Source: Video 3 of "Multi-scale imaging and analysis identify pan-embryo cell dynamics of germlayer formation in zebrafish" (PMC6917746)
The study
The authors use a custom four-lens light sheet microscope to film whole living zebrafish embryos carrying fluorescent germlayer reporters, and track the cells by computer through gastrulation and after it. The embryos are otherwise wild type, kept in their chorion and embedded in agarose in a tube.

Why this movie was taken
It compares the same recording without (left, "Unregistered") and with (right, "Registered") rigid alignment of the 3D images of consecutive time points, a step meant to separate movement of the embryo as a whole from local cell movements. Signal is greyscale; the caption does not name the channel, but it is probably the ubiquitous nuclear marker Tg(h2afva:h2afva-mCherry), which labels the nuclei of all cells. Each time point fuses four views. The bar at the bottom runs from 4 to 18 hours post fertilization (hpf); the methods give one time point every 2 min (the results text says 150 s). No scale bar.

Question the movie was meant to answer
How do the position and orientation of the embryo, and the cell movements seen in it, compare over time between the unregistered and registered data?

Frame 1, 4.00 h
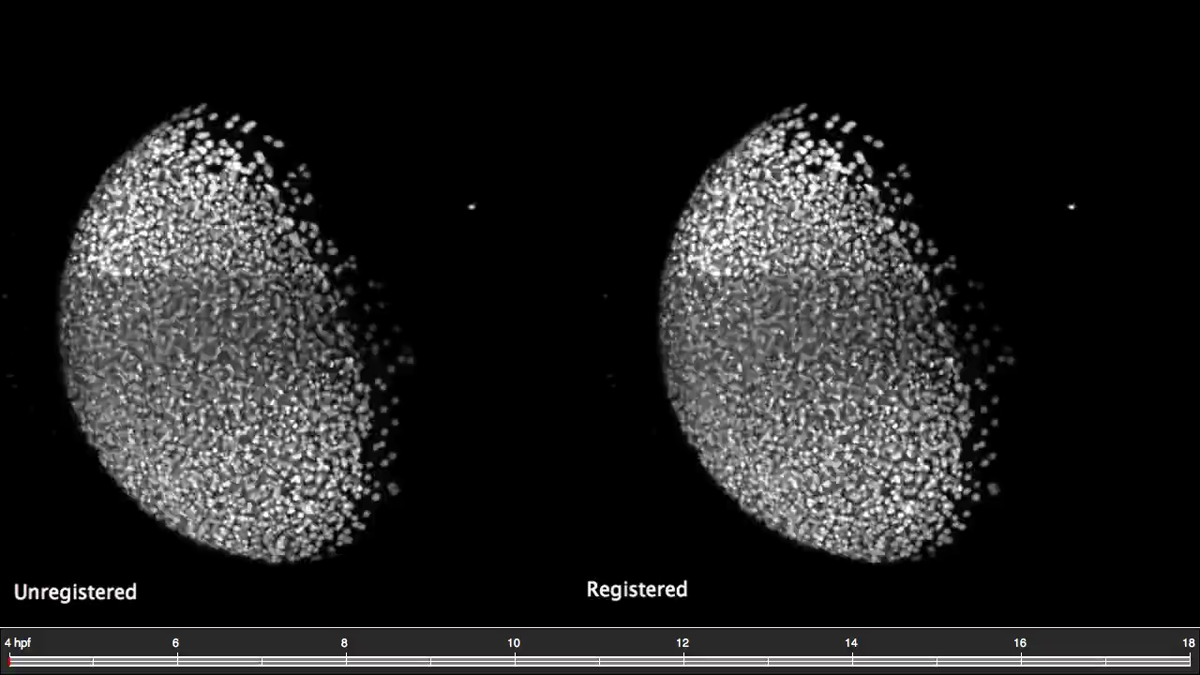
This is a whole zebrafish embryo at the late blastula stage, when a cap of several thousand cells, the blastoderm, sits on one large yolk cell. Three parts normally work together: a thin outer enveloping layer, the deep cells that will form the germ layers, and the yolk syncytial layer, whose nuclei share the yolk cell's cytoplasm at the blastoderm margin. In other work, yolk microtubules and a contractile actomyosin ring help pull the cap toward the vegetal pole (epiboly), while deep cells intercalate radially and thin it. Marginal cells later internalize as mesendoderm, then converge and extend into the body axis.

Here the nuclei, probably labelled by H2A-mCherry, pack the animal cap densely and stop at an oblique margin, leaving the yolk dark because it has no nuclei. Epiboly has therefore barely begun, and no shield or axis is visible. The sparse, separate nuclei just beyond the margin are probably yolk syncytial nuclei, though some could belong to marginal enveloping cells. The dimmer central band more likely reflects uneven view fusion than a different cell state.

Both copies have the same pose at this starting point. Registration will test how much later motion is whole-embryo drift or rotation and how much is cells moving relative to one another.

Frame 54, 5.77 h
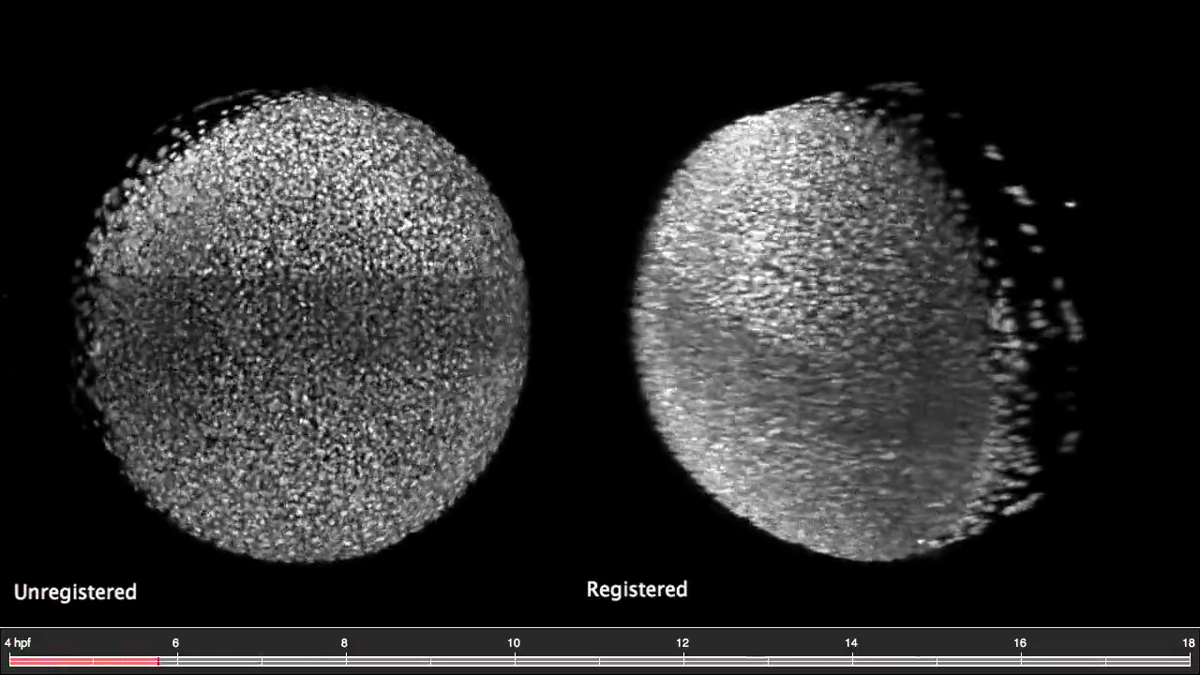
The blastoderm has begun spreading over the yolk while the whole embryo turned. In the unregistered copy the cap swings steadily from side-on until we look along the animal-vegetal axis and the margin survives only as a rim. Registration removes this turn, so it is whole-embryo rotation, probably possible because the embryo is free inside its chorion. The dim band stays level in the unregistered copy but tilts in the registered one, confirming that it belongs to the imaging.

Once aligned, the cap is broader and its dense margin has shifted modestly toward the vegetal pole, consistent with early epiboly driven by radial intercalation. Sparse nuclei now lie well ahead of the deep cells, probably in the yolk syncytial layer or leading enveloping cells. Nuclear size and spacing in the cap have barely changed, so any continuing divisions have not yet made the nuclei visibly smaller; their streaked shape after registration is probably rotated axial blur, not cell elongation. No shield is distinguishable here, although in another movie of this same embryo the mesendoderm label already rings the margin by this age, broadest on one side.

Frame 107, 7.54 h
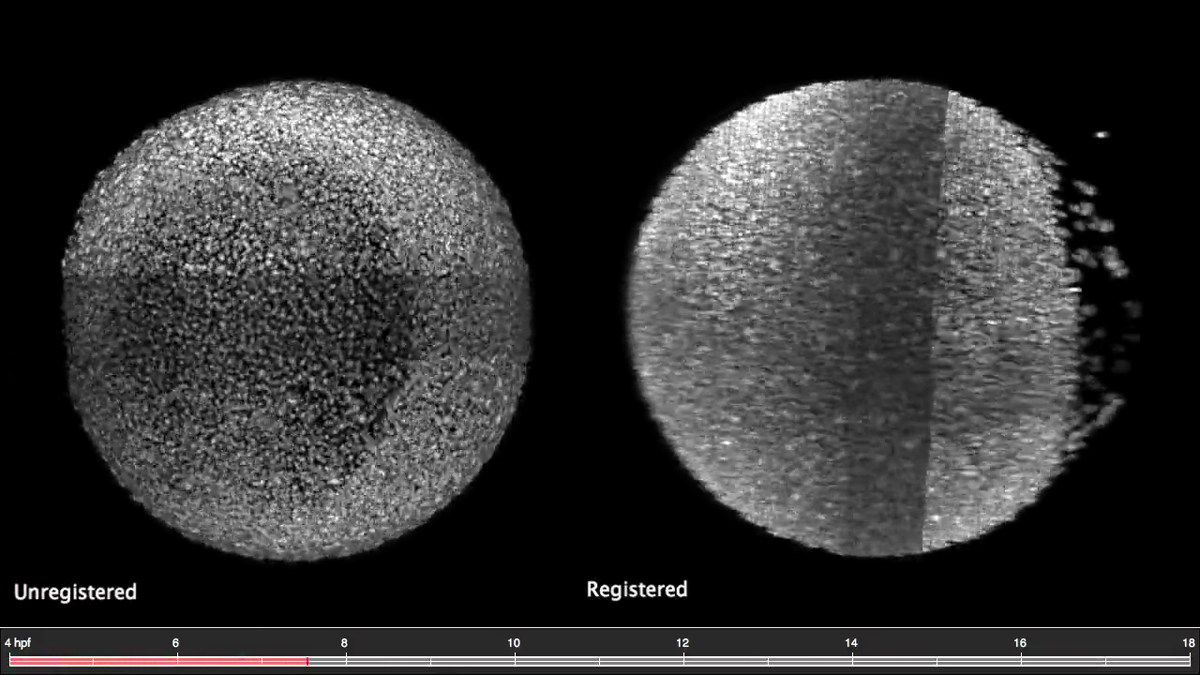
Epiboly now carries the blastoderm well past the embryo's equator. In the registered copy the deep-cell margin advances steadily toward the vegetal pole, the lagging side catches up, and the gap to the sparse leading nuclei narrows as the bare yolk is enclosed. Deep-cell intercalation and pull from the yolk cell and enveloping layer probably drive this together. The straight edge crossing the cap is the fusion seam, not a tissue boundary.

In the unregistered copy, still viewed along the animal-vegetal axis, a dimmer central disc of well-separated nuclei emerges inside a denser ring whose inner edge moves inward. The image shows both sides of the embryo at once, so the disc is probably the animal cap seen alone against the still-open yolk, and the ring is where that cap overlaps the advancing margin on the opposite side. The ring appears after the margin passes the equator, and its opening shrinks as the bare yolk in the registered copy does.

In another movie of this embryo the mesendoderm label fills the ring, while a ragged front of scattered labelled cells spreads toward the animal pole. Internalized mesendoderm is thus moving animalward as the margin moves vegetally, though no cell is visibly internalizing here.

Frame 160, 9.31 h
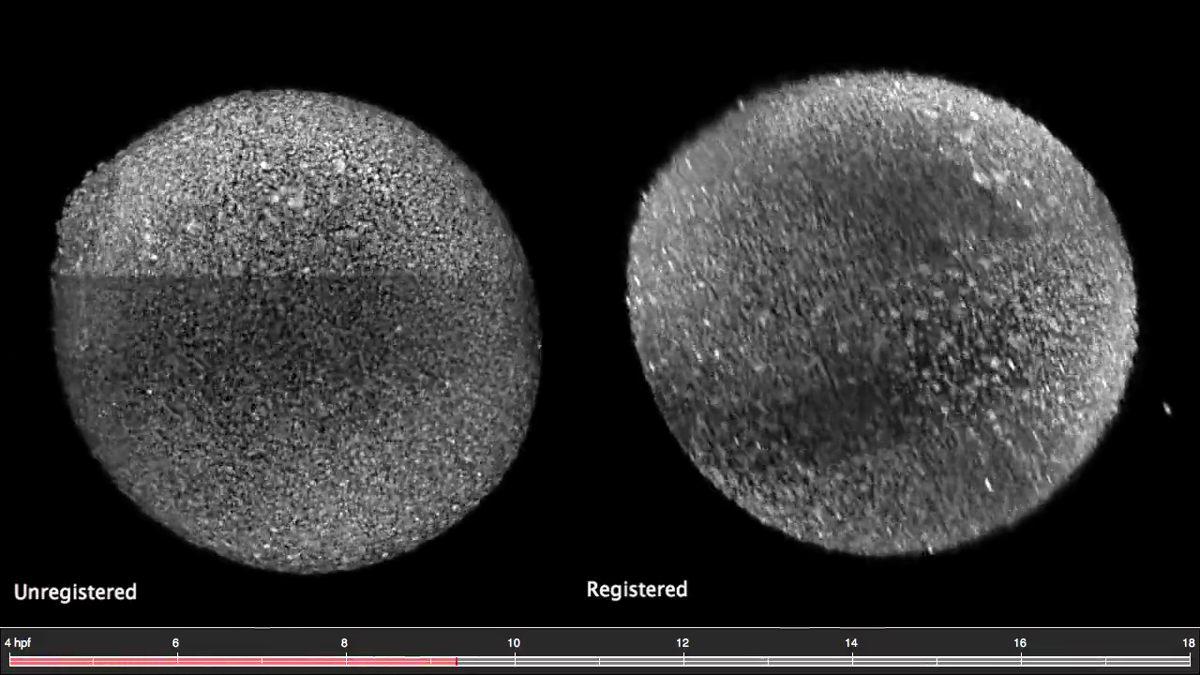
The blastoderm has almost finished wrapping the yolk. In the registered copy the margin advances over the sparse leading nuclei, and by about 8.4 h no bare yolk remains visible. In the unregistered copy the dim disc shrinks and slides to one rim by about 8.7 h, while the nuclei inside it move the other way. Two layers moving in opposite directions fit a turning embryo whose far side carries the closing vegetal opening toward the rim. In another movie of this embryo, the labelled dorsal forerunner cells sit at that same rim; in other work they lead the dorsal margin to the vegetal pole (PMC4958335). Final closure itself is not resolved.

This second turn brings a flank into view. In the registered copy, nuclei across the facing flank instead drift together toward one side, probably dorsal, at roughly an eighth of the embryo's diameter per hour, as expected of convergence. Their streaks swing round with the seam, confirming that those are blur.

From about 8.7 h a region of well-separated nuclei, some large, emerges in both copies. It may be a ventral or lateral area thinned as cells converge, though the new viewing angle could contribute. No body axis is distinguishable yet.

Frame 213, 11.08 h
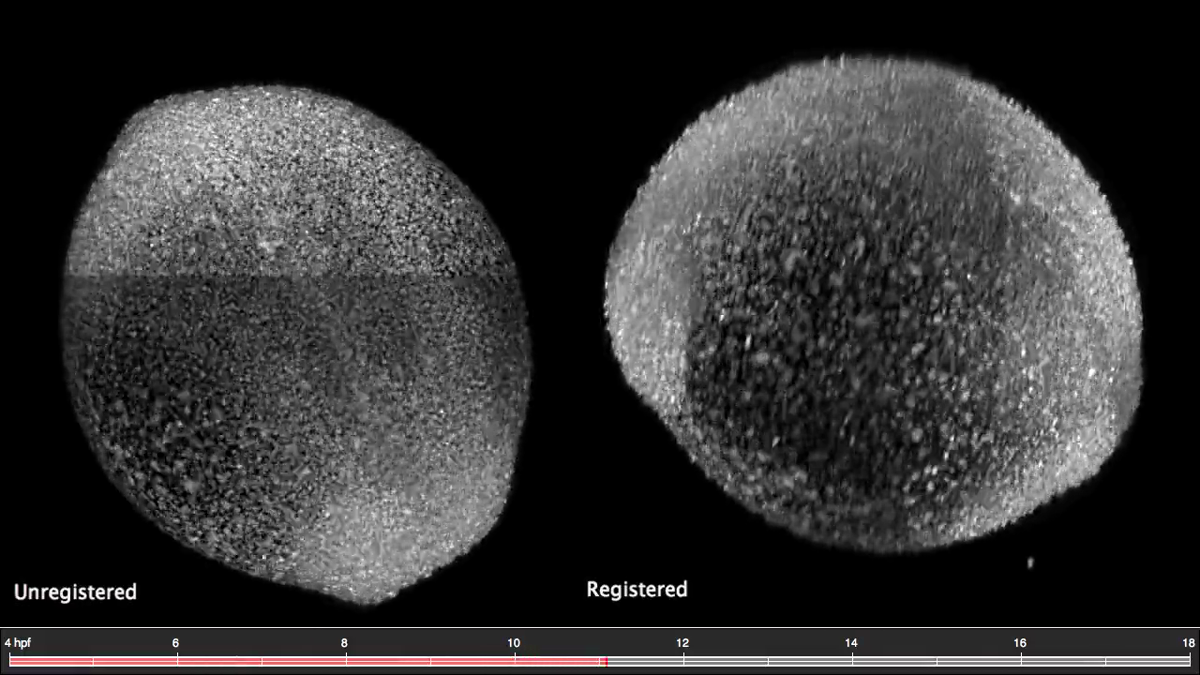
The embryo is passing from gastrulation to axis formation: cells gather into a thick embryonic body and leave a thin covering over the opposite, probably ventral, yolk. In the registered copy the patch of well-separated nuclei grows from one flank until it fills most of the facing side, while nuclei keep drifting toward the opposite, dense side. The patch keeps widening after alignment and dense tissue borders it ever more sharply, so real thinning is more likely than a viewing effect. This matches other work, where the dorsal side is compressed from side to side while the ventral side expands between 8 and 10 h (PMC8481280). The large spaced nuclei are probably an enveloping or ectodermal covering, since they carry the epiblast-ectoderm assignment in another movie of this embryo; yolk syncytial nuclei may be among them.

The embryo lengthens mainly between about 9.3 and 10 h, when its long axis reaches about 1.1 to 1.2 times the short one, and by 11 h two dense bulges flank the thin area. The bulge poor in mesendoderm label, on the former animal side, is probably the head rudiment; the opposite one, near the closed vegetal pole and marked by the forerunner-derived cluster, is probably the tail bud. No somites are resolved.

In the unregistered copy the thin flank enters view only late, while the fusion streaks keep turning in the registered one, so the embryo is still rotating.

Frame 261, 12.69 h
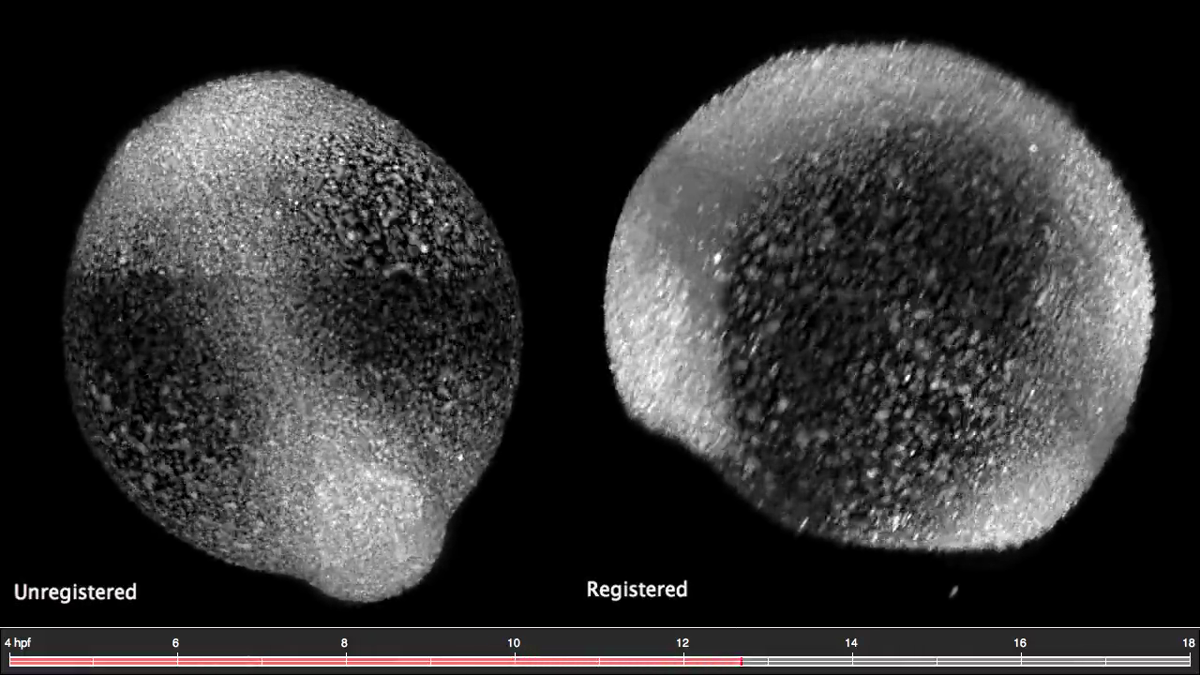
The embryo is drawing its cells together into a recognisable body axis. In the unregistered copy, a broad dense sheet becomes a band running between the two swollen ends of the embryo, while sparse areas open on both sides. A simple turn would be expected to expose one flank and hide the other, so this two-sided narrowing points to convergence toward the dorsal midline. In other work, mediolateral intercalation also lengthens the axis. The fusion seam dims part of both flanks but cannot account for the band.

At one end, dense tissue rounds up into a knob set off from the yolk by a concavity. It is the head rudiment: in another movie of this embryo the knob is labelled as ectoderm and nearly free of mesendoderm, which instead borders its trunkward side. The broader opposite end is the tail bud, where the endoderm marker outlines the ring of the forming Kupffer's vesicle. In the registered copy, dense tissue arches around the sparse, probably ventral, yolk covering, with a sharp step beneath the head bulge.

The unregistered pose now changes little, so tissue reshaping outweighs whole-embryo rotation. Somites, expected by this age, are not resolved.

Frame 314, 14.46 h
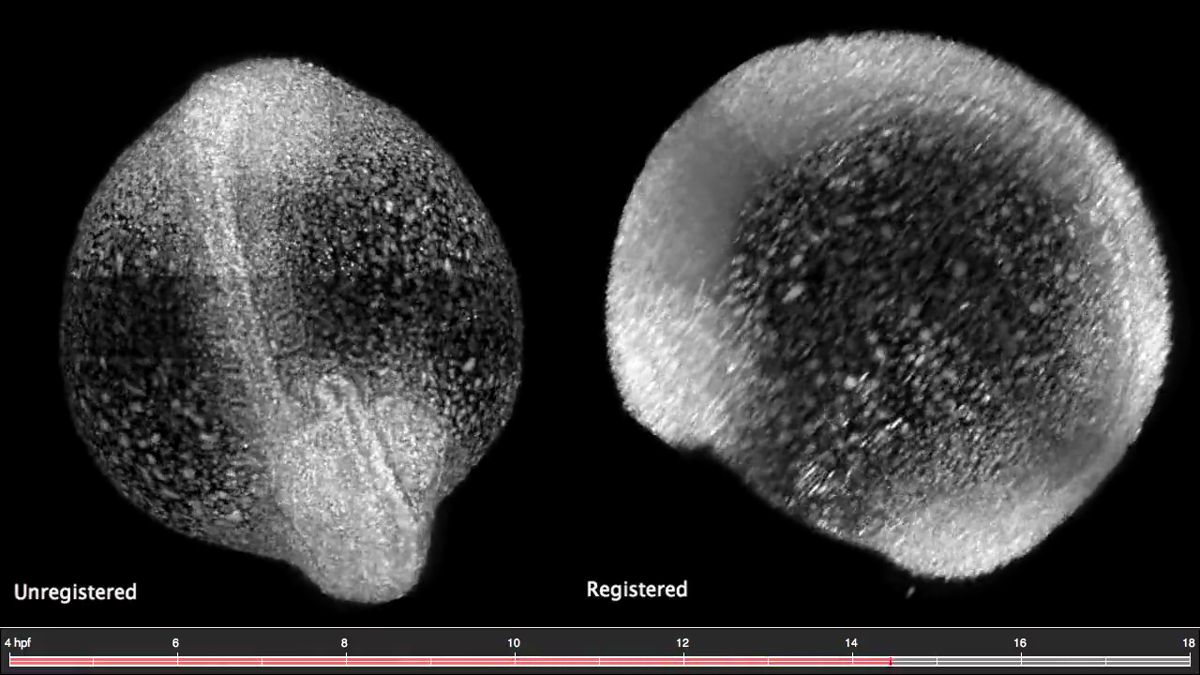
The embryo is now turning its axis into organ rudiments. In the head knob, a fine hairpin-like contour appears from about 13.2 to 13.4 h and sharpens by 14.46 h, with a rounded lobe on each side of it. The hairpin probably outlines the narrow midline brain rudiment, its rounded end being the front tip of the forebrain, and the lobes are probably optic vesicles; all three carry the ectoderm label in another movie of this embryo. In other work the eye field resists the midline convergence of the neural plate behind it, so the optic vesicles bulge out sideways as the neural keel forms (PMC3898423).

Behind the head, the broad band condenses into a narrow, sharply edged ridge by about 13.6 h, probably the neural keel becoming a rod as cells converge on the midline. From about 13.4 h, block-like units separated by transverse clefts line both sides of this ridge. These are somites, and the study labels them here in another movie of this embryo, so the trunk mesoderm is visibly segmenting.

In the registered copy, parallel layers emerge within the dorsal arc. The bulge opposite the stepped head end grows and rounds outward as the tail bud lengthens the body. The unregistered pose is nearly steady, so these changes are mainly tissue movement.

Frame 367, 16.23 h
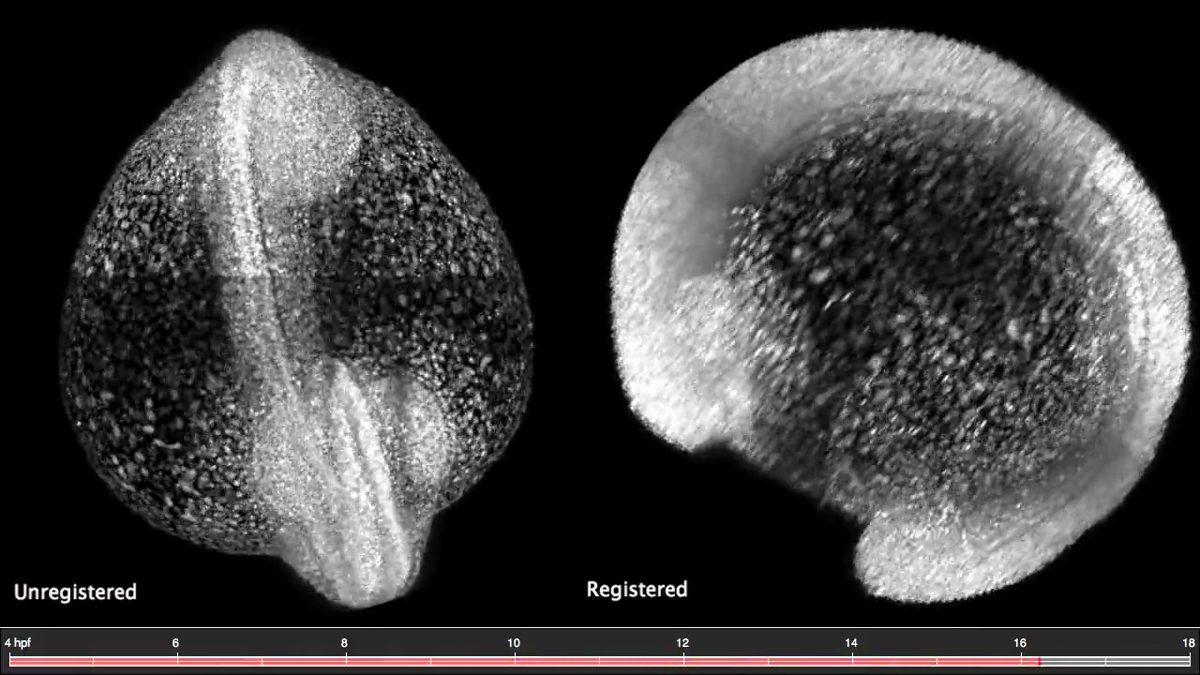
The body axis is lengthening and its far end is starting to lift free of the yolk. In the registered copy, a notch undercuts the tail bud from about 15 h and deepens, leaving a blunt, overhanging tip by 16.23 h. In other work, progenitor cells in the tail bud feed the trunk and tail while convergence narrows the tissue. Fine lengthwise layers sharpen within it and along the dorsal arc, while the somite clefts beside the trunk grow fainter.

In the unregistered copy, the hairpin in the head straightens and thickens into two bright parallel strips that still meet at the forebrain tip, with a lobe on each side. The strips are probably the two walls of the brain rudiment, and the lobe on one side separates from them as an optic vesicle by about 15.5 to 16.2 h. At the other end of the axis the tail bud rounds into a compact knob, and the trunk ridge between them brightens and narrows.

The pose barely changes in either copy, so tissue growth and reshaping dominate.

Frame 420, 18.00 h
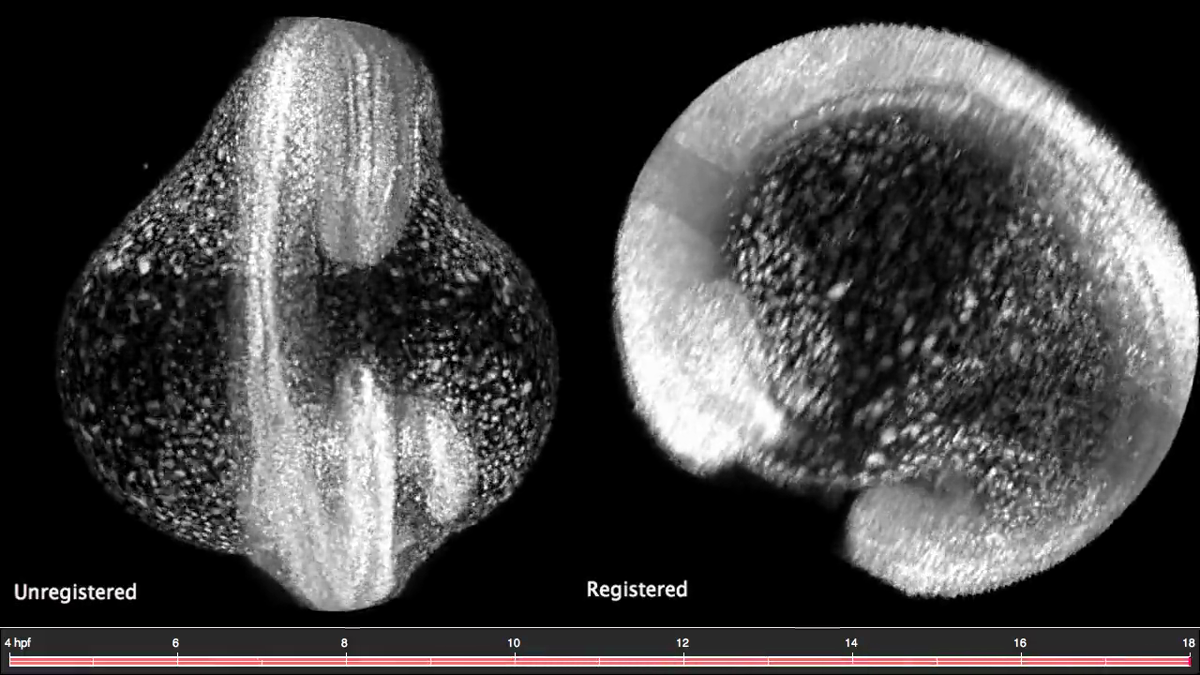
The tail bud is now growing out over the yolk toward the head. In the unregistered copy its rounded tip barely advances until about 17 h, then moves steadily and closes about a third of the gap to the forebrain tip, which stays almost still. Lengthwise strands emerge inside it from about 17.2 h, probably neural, notochord and paraxial tissue laid down behind the tip. From about 17.1 h, the sparse-celled yolk outline draws in beside the tail into a waist, probably the start of the yolk extension; in the registered copy the notch under the tail deepens.

The two axis ends now face each other across the ventral yolk while the trunk runs past both. The image superimposes the dorsal trunk on these ventral structures, so it does not show by itself which side is nearer. In the head, the two bright strips close up around the midline of the brain, and the optic vesicle beside them stands increasingly apart. Somite boundaries are not clear at this stage.

Both poses stay nearly steady: registration mattered most for the earlier turns, whereas now growth dominates.

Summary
A zebrafish embryo builds its body by first spreading a cap of cells over the yolk, then gathering those cells into an axis. At 4 h the blastoderm covered one side of the yolk cell. By 7.54 h its margin had passed the equator, and by about 8.4 h no bare yolk was visible, though final closure stayed unresolved. Radial intercalation and pull from the yolk cell and enveloping layer probably drove this, as in other work. From about 8.7 to 11 h a thinly covered region opened as dense tissue gathered elsewhere; the embryo lengthened mainly between 9.3 and 10 h, with head and tail rudiments at its ends. From 11 to 14.5 h the broad sheet narrowed into a ridge, as expected from convergence and extension; somites lined it from about 13.4 h, and the head formed a midline brain rudiment flanked by optic vesicles. From about 15 h the tail bud undercut itself from the yolk, and after 17 h its tip advanced toward the head. Internalization and individual intercalations were not resolved.

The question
The movie answers partly. Both copies start alike at 4 h. Without registration the embryo turns from side-on until we look along the animal-vegetal axis by 5.77 h, then turns again from about 7.6 h to bring a flank into view; from about 11 to 11.5 h it moves little. During the second turn two layers of nuclei move in opposite directions, as expected of near and far sides of a rotating embryo. With registration, the animal side keeps its place while the margin advances, and the turning fusion seam shows the rotation being removed. The head later lies on the former animal side and the tail bud on the vegetal side, so orientation is retained. What remains after alignment is local: margin advance, then a shared drift of flank nuclei toward the dorsal side, then axis growth. Cells are not traced individually, and some residual spin around the animal-vegetal axis cannot be excluded.

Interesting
1. Whole-embryo turning is large before about 11 h, then nearly stops. Shifting weight during epiboly could reorient the embryo inside its chorion, and the longer body might later restrict it. The timing is fairly sure, the cause a guess. Compare registration transforms across many embryos, tilted tubes and dechorionated embryos.

2. Between about 6.2 and 10.8 h, flank nuclei in the aligned copy drift together toward the future dorsal side, reaching roughly an eighth of the embryo's diameter per hour. No opposing layer is seen, which favours convergence over leftover spin. Moderately sure. Test by tracking both flanks in 3D and by repeating the alignment in a mutant that lacks convergence.

3. Large, spaced nuclei cover the yolk from about 11 to 18 h. In another movie of this embryo they carry the epiblast-ectoderm assignment, which favours a surface covering, but yolk syncytial nuclei could be included. Their presence is sure, their identity not. Label the yolk syncytial layer by injection, use a krt4 enveloping-layer reporter, and track both.

